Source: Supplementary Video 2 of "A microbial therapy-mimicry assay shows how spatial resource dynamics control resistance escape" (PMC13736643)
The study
The authors grow colonies on agar from single engineered budding yeast cells (Saccharomyces cerevisiae, strain yNA16) and use temperature as a mimic of therapy. Unswitched cells are built to be thermosensitive: they proliferate at 30 °C (treatment off) and arrest at 35 °C (treatment on). A random, irreversible recombinase switch makes a cell thermoresistant and changes its fluorescence from red (yEmRFP) to green (yEGFP). Resistant cells therefore keep arising as the colony grows.

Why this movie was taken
It is the example colony for continuous treatment: growth at 30 °C, then a shift to 35 °C held to the end. A grey frame outline marks treatment on. In the paper's false colours, sensitive cells are blue and resistant cells yellow; other tones and the brightness scaling are not explained. Single panel, fluorescence zoom microscope, one frame every 30 min; printed clock 00:00 to 167:00 (hours:minutes), where 0 is 24 h after seeding. Scale bar 1 mm.

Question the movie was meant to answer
Where and when do resistant clones become visible under continuous treatment, and what happens to them and to the colony outline over time?

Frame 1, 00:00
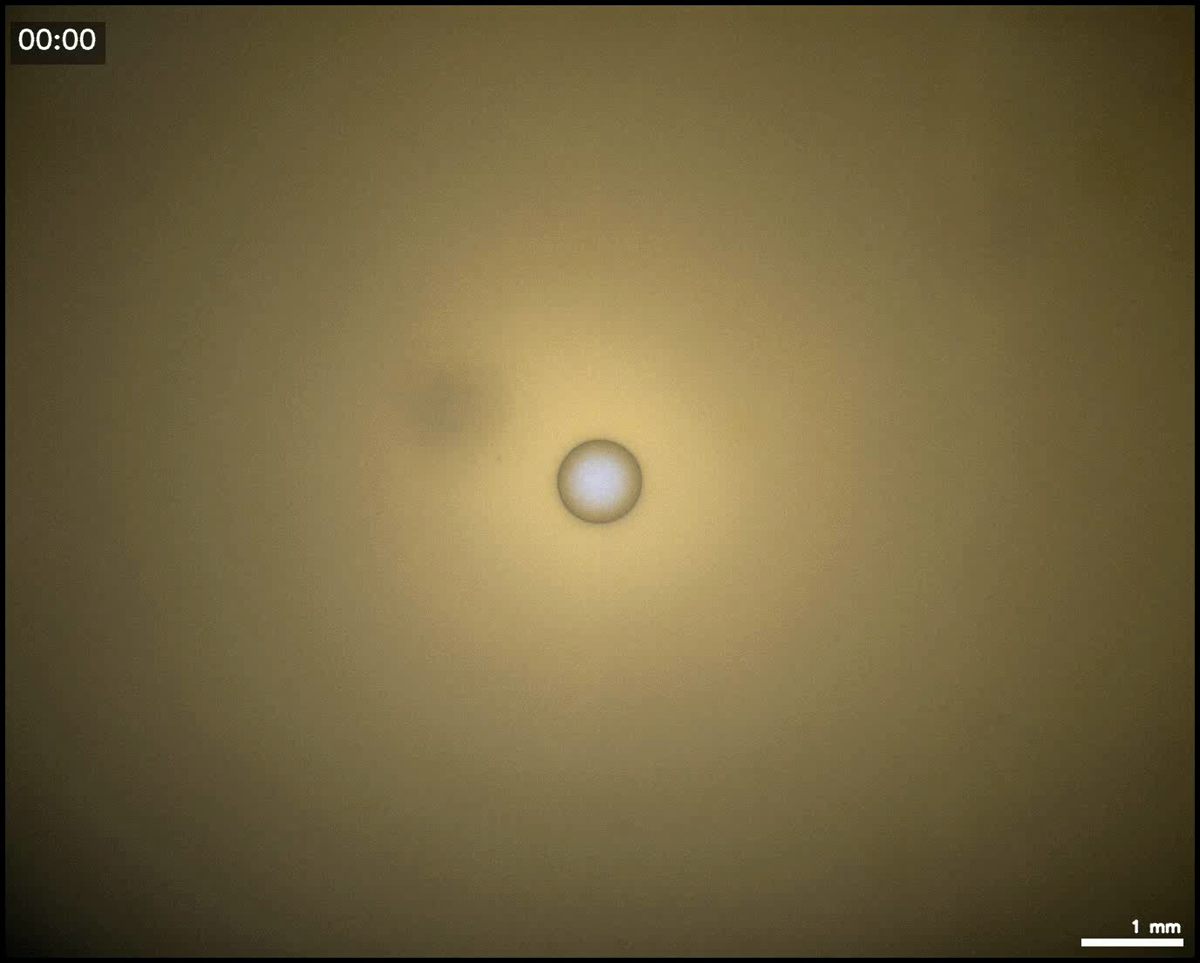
This colony was founded by a single budding yeast cell whose non-motile descendants stay packed together on the agar, so relatives remain neighbours and lineages can form patches or sectors. In yeast colonies generally, outward expansion depends mostly on well-fed cells near the rim, while nutrient depletion slows the crowded interior. A cell's position should therefore affect how many descendants it leaves. Here, unswitched cells make yEmRFP and divide at 30 °C but arrest at 35 °C. Rare recombinase events permanently convert individual cells to the yEGFP-expressing, thermoresistant state, and all their progeny inherit it. Continuous heat will test which resistant lineages can expand once their sensitive neighbours stop, and whether those neighbours still hold them in by occupying space and using nutrients.

At 24 h after seeding, the colony is untreated, with no grey outline around the frame. It is already about 0.8 mm across, which probably means tens of thousands of cells or more, and its smooth circular edge fits even growth in all directions. Sensitive-cell signal dominates the centre, probably strongest there because the colony is thicker. No resistant clone is resolved, though small ones could already exist; the diffuse glow outside the colony is background, not resistant yeast.

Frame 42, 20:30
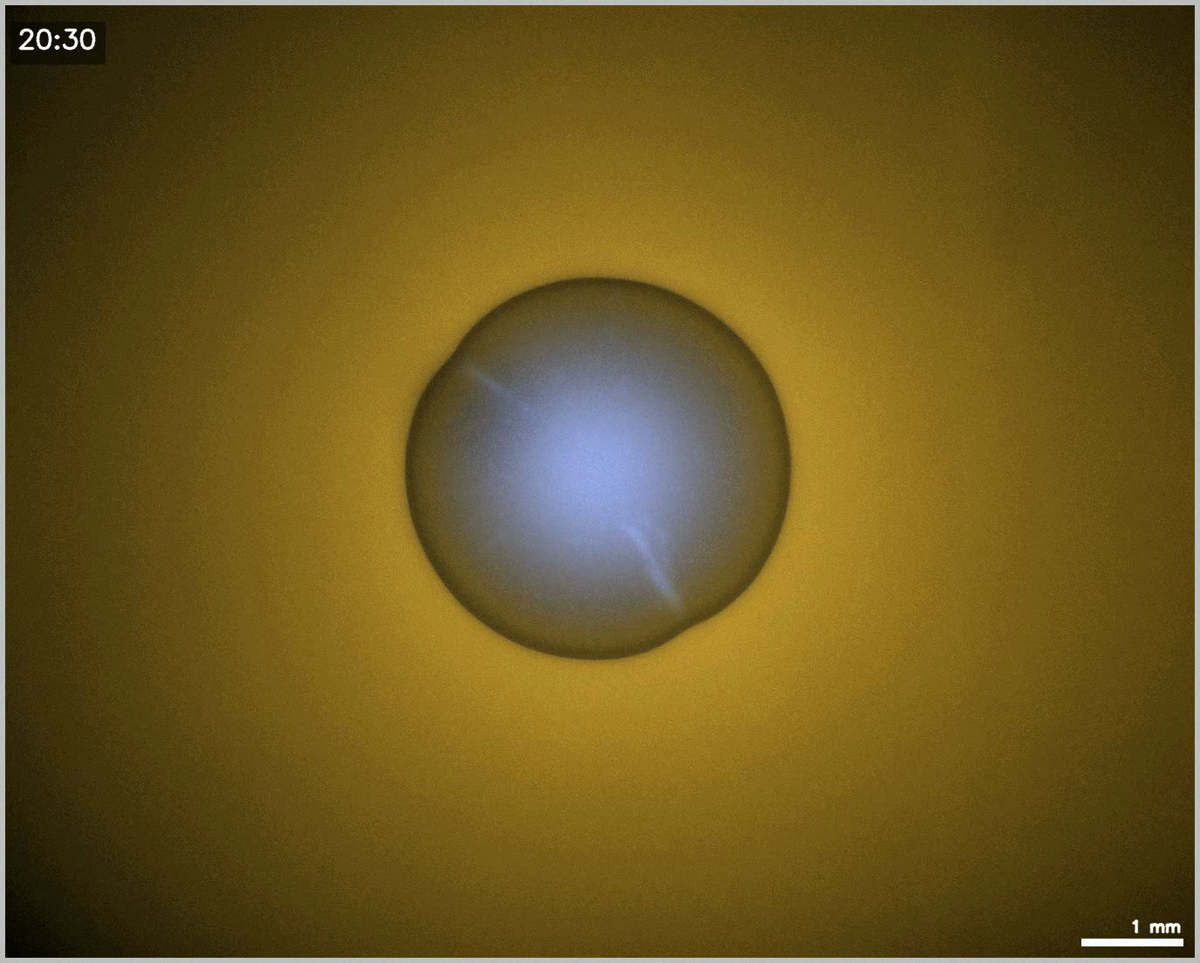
The colony spends most of this interval in untreated expansion, with dividing cells near its rim pushing the edge outward. Its diameter rises from about 0.8 to 3.8 mm at a nearly steady rate, about 70 µm per hour at each edge. Constant radial advance, rather than ever-faster spread, supports the idea that a limited outer band drives growth while interior cells contribute less.

Two narrow streaks become clear by about 10 to 13 h and lengthen toward opposite sides of the colony, ending at shallow notches in an otherwise round edge. They show sensitive-cell signal, so they are not recognisable resistant clones. They may be slower-growing lineages overtaken by their neighbours, or creases caused by uneven growth or the agar surface. They form before any heat, and a similar streak ending in a dent appears in the study's untreated colony, so heat is not needed to make them.

Treatment begins at 18:00. Over its first two and a half hours each edge still gains about 70 to 75 µm per hour, so sensitive-cell arrest has not yet reached the outline. The present size mainly reflects growth at 30 °C, and any resistant lineages remain too small or dim to resolve.

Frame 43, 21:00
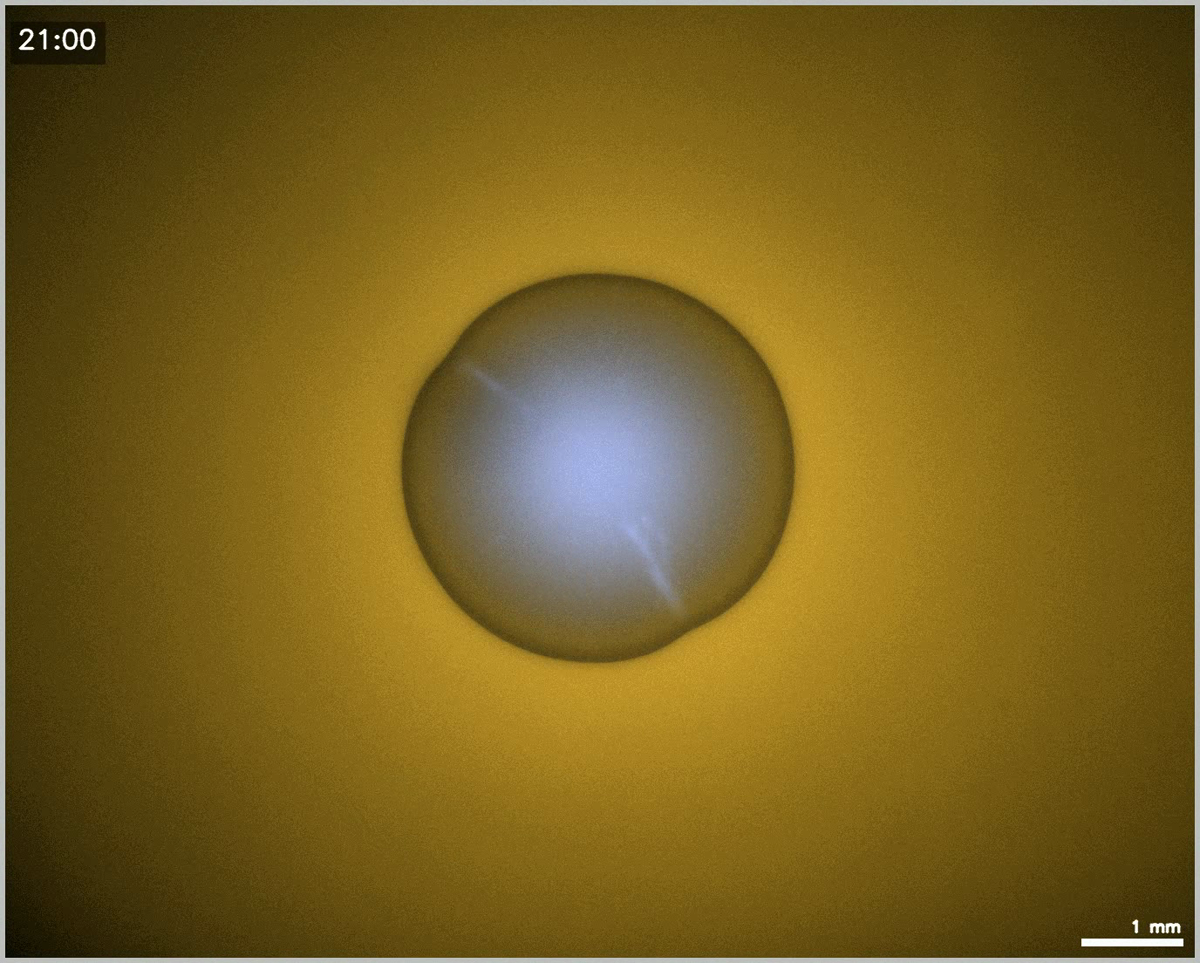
Sensitive cells at the rim are still pushing the colony outward despite the treatment. Each edge gains roughly 35 to 40 µm in half an hour, taking the diameter from about 3.8 mm to just over 3.8 mm. Within measurement error this matches the untreated pace of about 70 µm per hour, so arrest has not yet reached the colony outline.

A lag is plausible: the agar must warm, the thermosensitive function must fail, and cells already committed to division may finish it. Cells still enlarging could also push the edge without completing new divisions. The movie cannot separate these.

The advance is nearly even around the rim, arguing against one resistant lineage driving it, and no resistant clone is resolved. The two notches persist beside the streaks, so growth there still trails its neighbours. The centre looks slightly brighter, but so does the surrounding agar, so this is not evidence of more yEmRFP.

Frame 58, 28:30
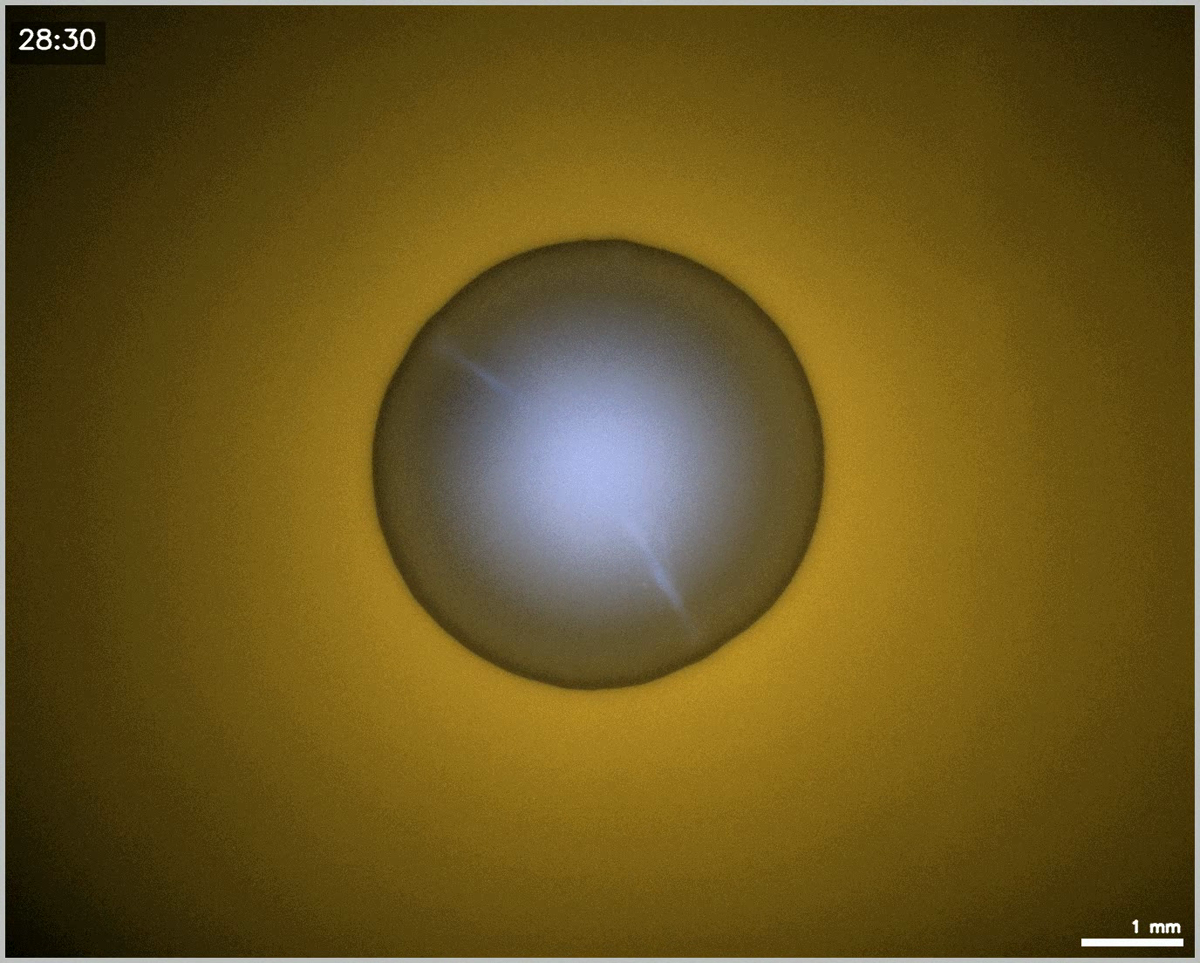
Sensitive cells are now slowing as heat arrest takes hold, so the push at the rim is fading. Each edge still advances roughly 60 to 70 µm per hour just after 21:00, about 45 by 24:00, and only about 20 by 27:00 to 28:30, leaving the colony about 4.4 mm across. A gradual decline suggests that cells stop at different times, probably as they finish cycles already begun or run down functional thermosensitive product. Nutrient depletion contributes little: the study's untreated colony, of similar size, still advances about 60 µm per hour over these hours, so heat is the main cause.

The two notches become much shallower, probably because neighbouring cells spread sideways into them and growth at the leading edge slows. The streaks remain, so they record earlier growth.

No resistant clone is clearly resolved, but from about 24:00 a faint pinpoint stays in one place beside the longer streak, well inside the rim; it could be a very small resistant clone or debris. By 28:30 the rim shows a very slight bump on the side nearest the upper arc, perhaps a lineage still dividing, but it carries no distinct resistant-cell signal. Slower sensitive growth should now make such differences easier to see.

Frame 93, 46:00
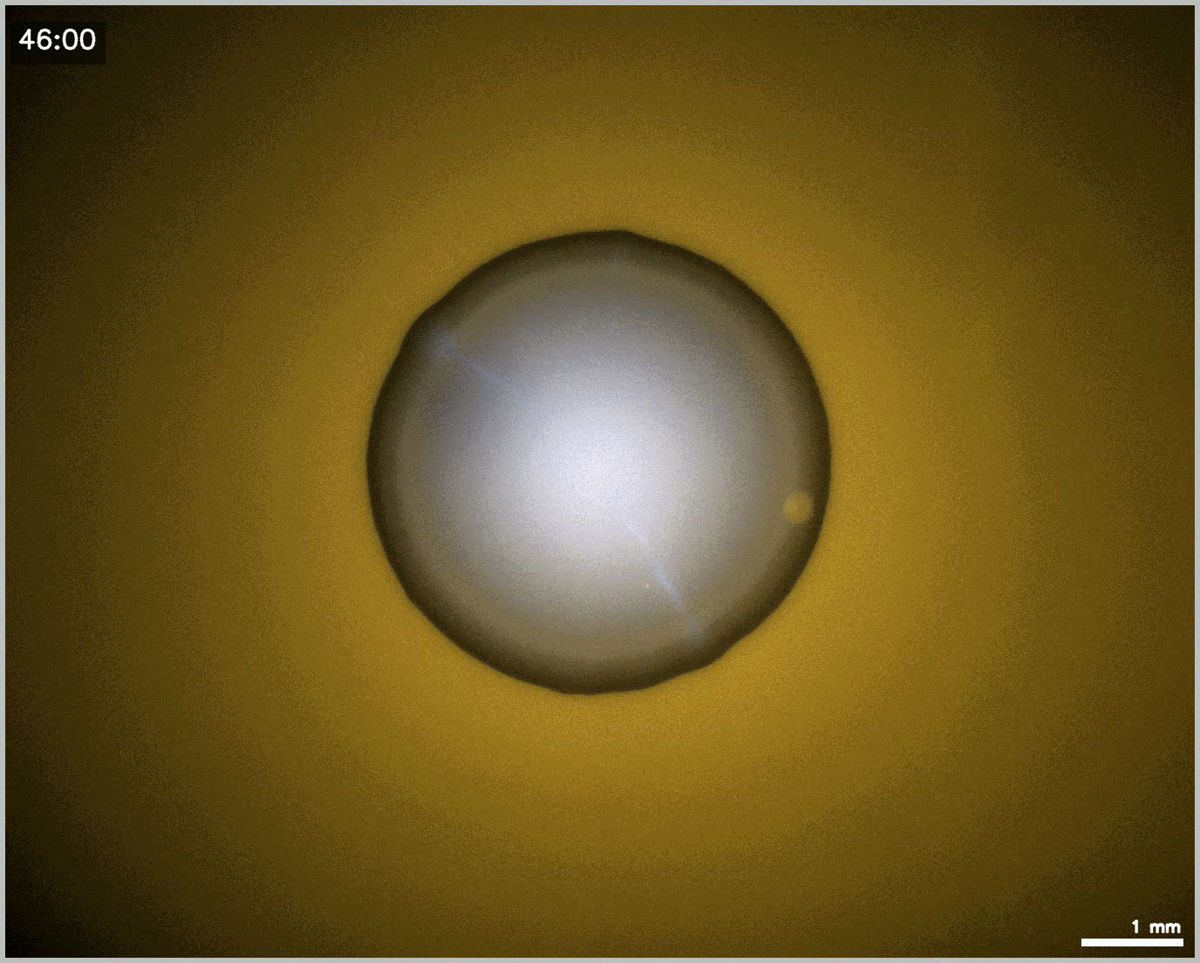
Heat arrest now holds the sensitive population, and the first clear resistant clone is expanding inside it. The colony edge gains only about 0.1 mm in diameter, mostly before 35 h, then stalls near 4.5 mm.

A yEGFP-expressing speck is barely visible by 36:00, distinct by 39:00, and a round patch about 0.3 mm wide by 46:00. It lies just inside the rim, probably descended from one switched cell whose small early clone went undetected. Nutrients are probably better there than in the interior. Its diameter grows roughly 40 µm per hour once it can be measured, yet the rim beside it has not bulged, so it is probably displacing or overgrowing arrested neighbours. The pinpoint beside the streak, seen before this clone, brightens a little but stays tiny; it could be a confined clone or debris.

The rim bumps, including shoulders where notches were, show no resistant signal and stop growing, weakening my earlier idea of a still-dividing lineage. The centre's mixed tone could reflect autofluorescence or scaling, so it is not evidence of widespread switching.

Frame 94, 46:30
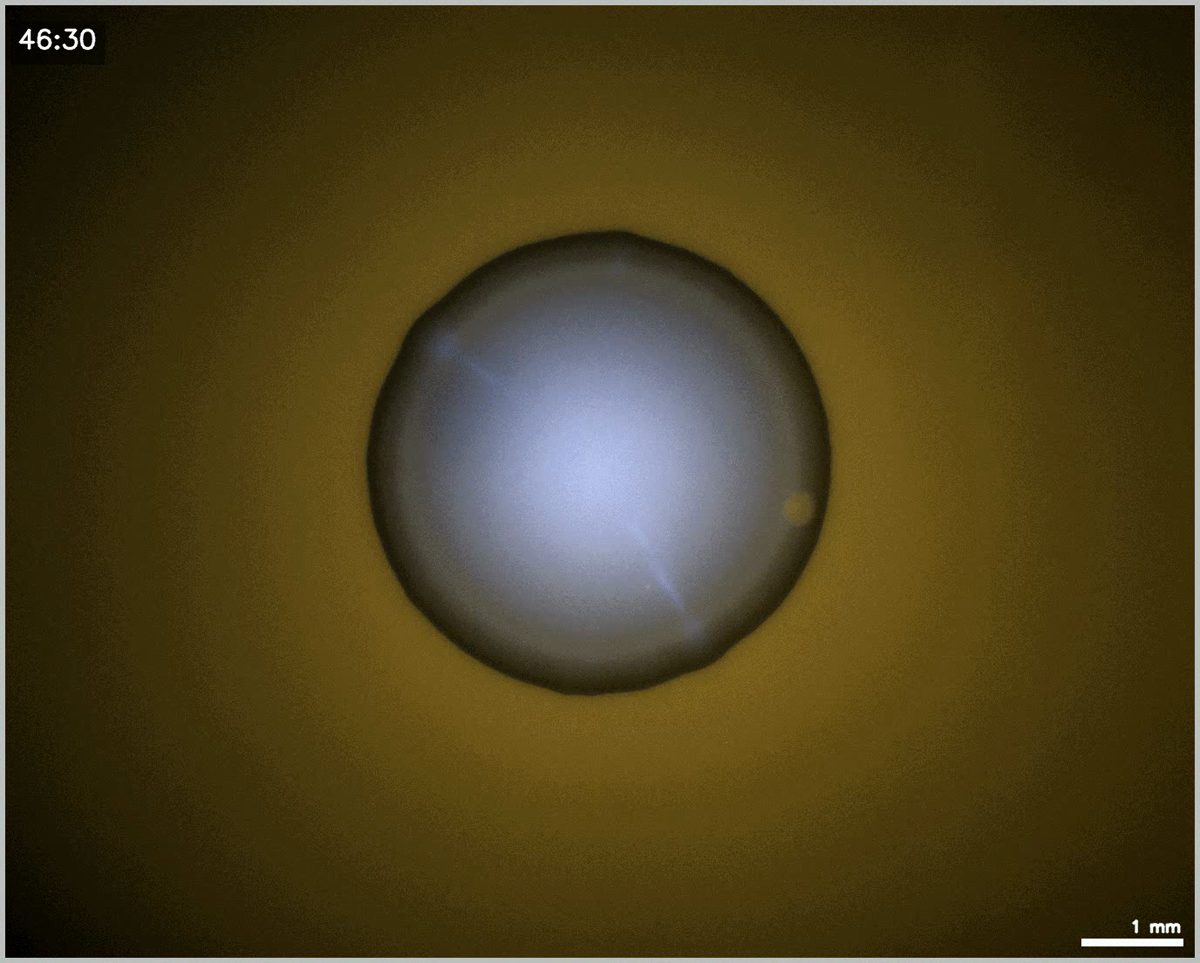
The colony stays heat-arrested over this half hour, with its outline unchanged at about 4.5 mm, while the resistant clone inside the rim probably keeps dividing. Its patch stays about 0.3 mm wide; at the earlier pace of about 40 µm per hour it would gain only 20 µm, which is near the measurement limit, and the rim beside it still does not bulge.

The resistant-channel signal drops abruptly in the clone, the sensitive interior and the cell-free agar alike, so this is a change in illumination or display scaling, not loss of yEGFP. Resistant cells cannot switch back, and a whole population would not lose its protein this fast. The colony centre loses its mixed tone in the same step, which strengthens the view that this tone was not widespread switching. The clone still stands out from its neighbours, as expected for a real yEGFP-expressing lineage. The tiny speck beside the streak is now barely visible, so its identity remains open.

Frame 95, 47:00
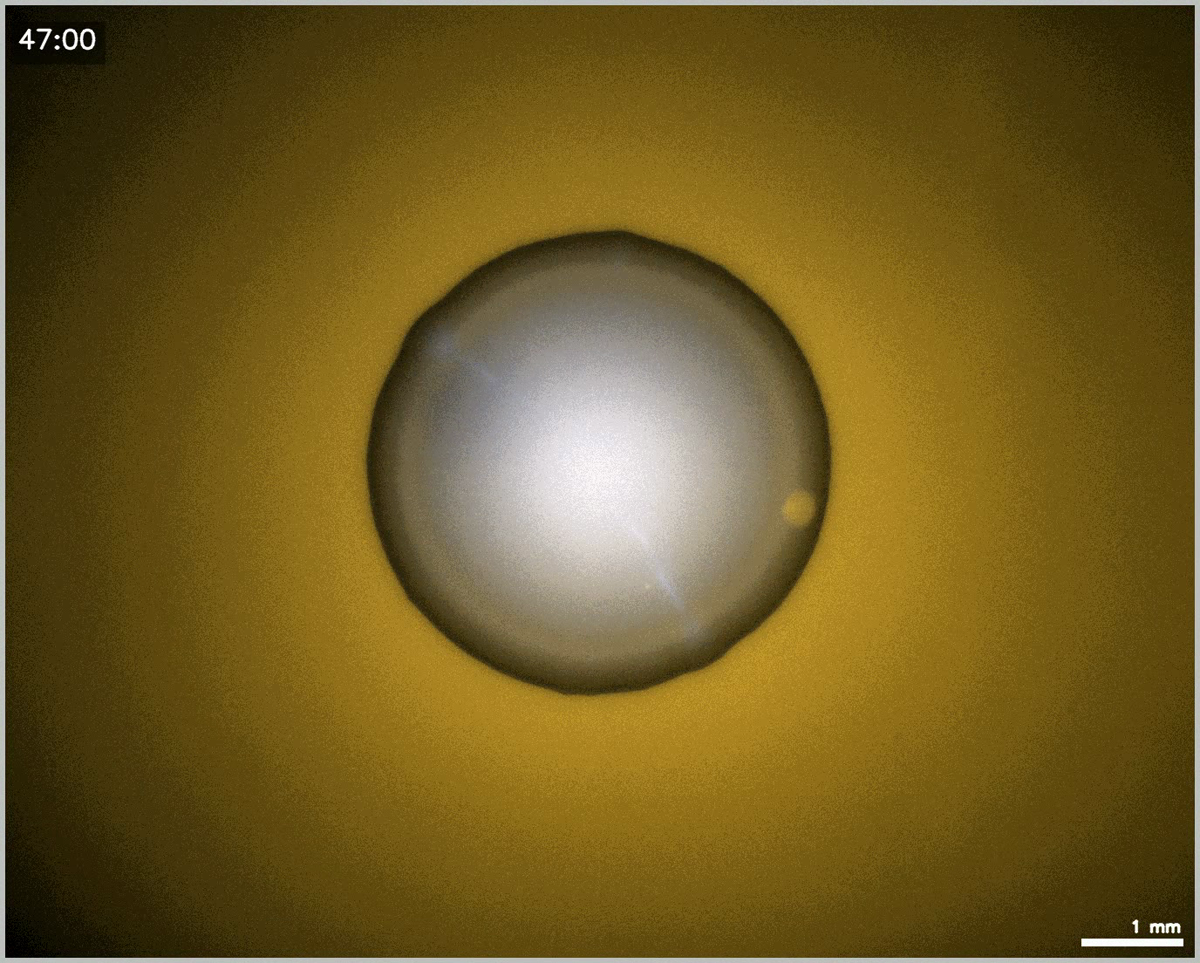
The colony shows no measurable biological change in this half hour: sensitive cells remain heat-arrested, with the outline still about 4.5 mm across. The resistant clone stays a round patch roughly 0.3 mm wide. At its earlier pace it would widen by only about 20 µm between frames, too little to measure here, so continued division is likely but not shown.

The resistant-channel signal rebounds together in the clone, the sensitive interior and the bare agar, confirming that the previous drop was illumination or scaling; neither step reports yEGFP made or lost. The returning mixed tone at the centre is likewise not new switching.

A strip of sensitive colony about 0.1 mm wide still separates the clone from the open agar, and the rim there does not bulge. Arrested cells therefore still lie between the resistant lineage and fresh territory, and probably slow its access to it. The tiny speck beside the streak persists in place without enlarging, so it remains either a confined clone or debris.

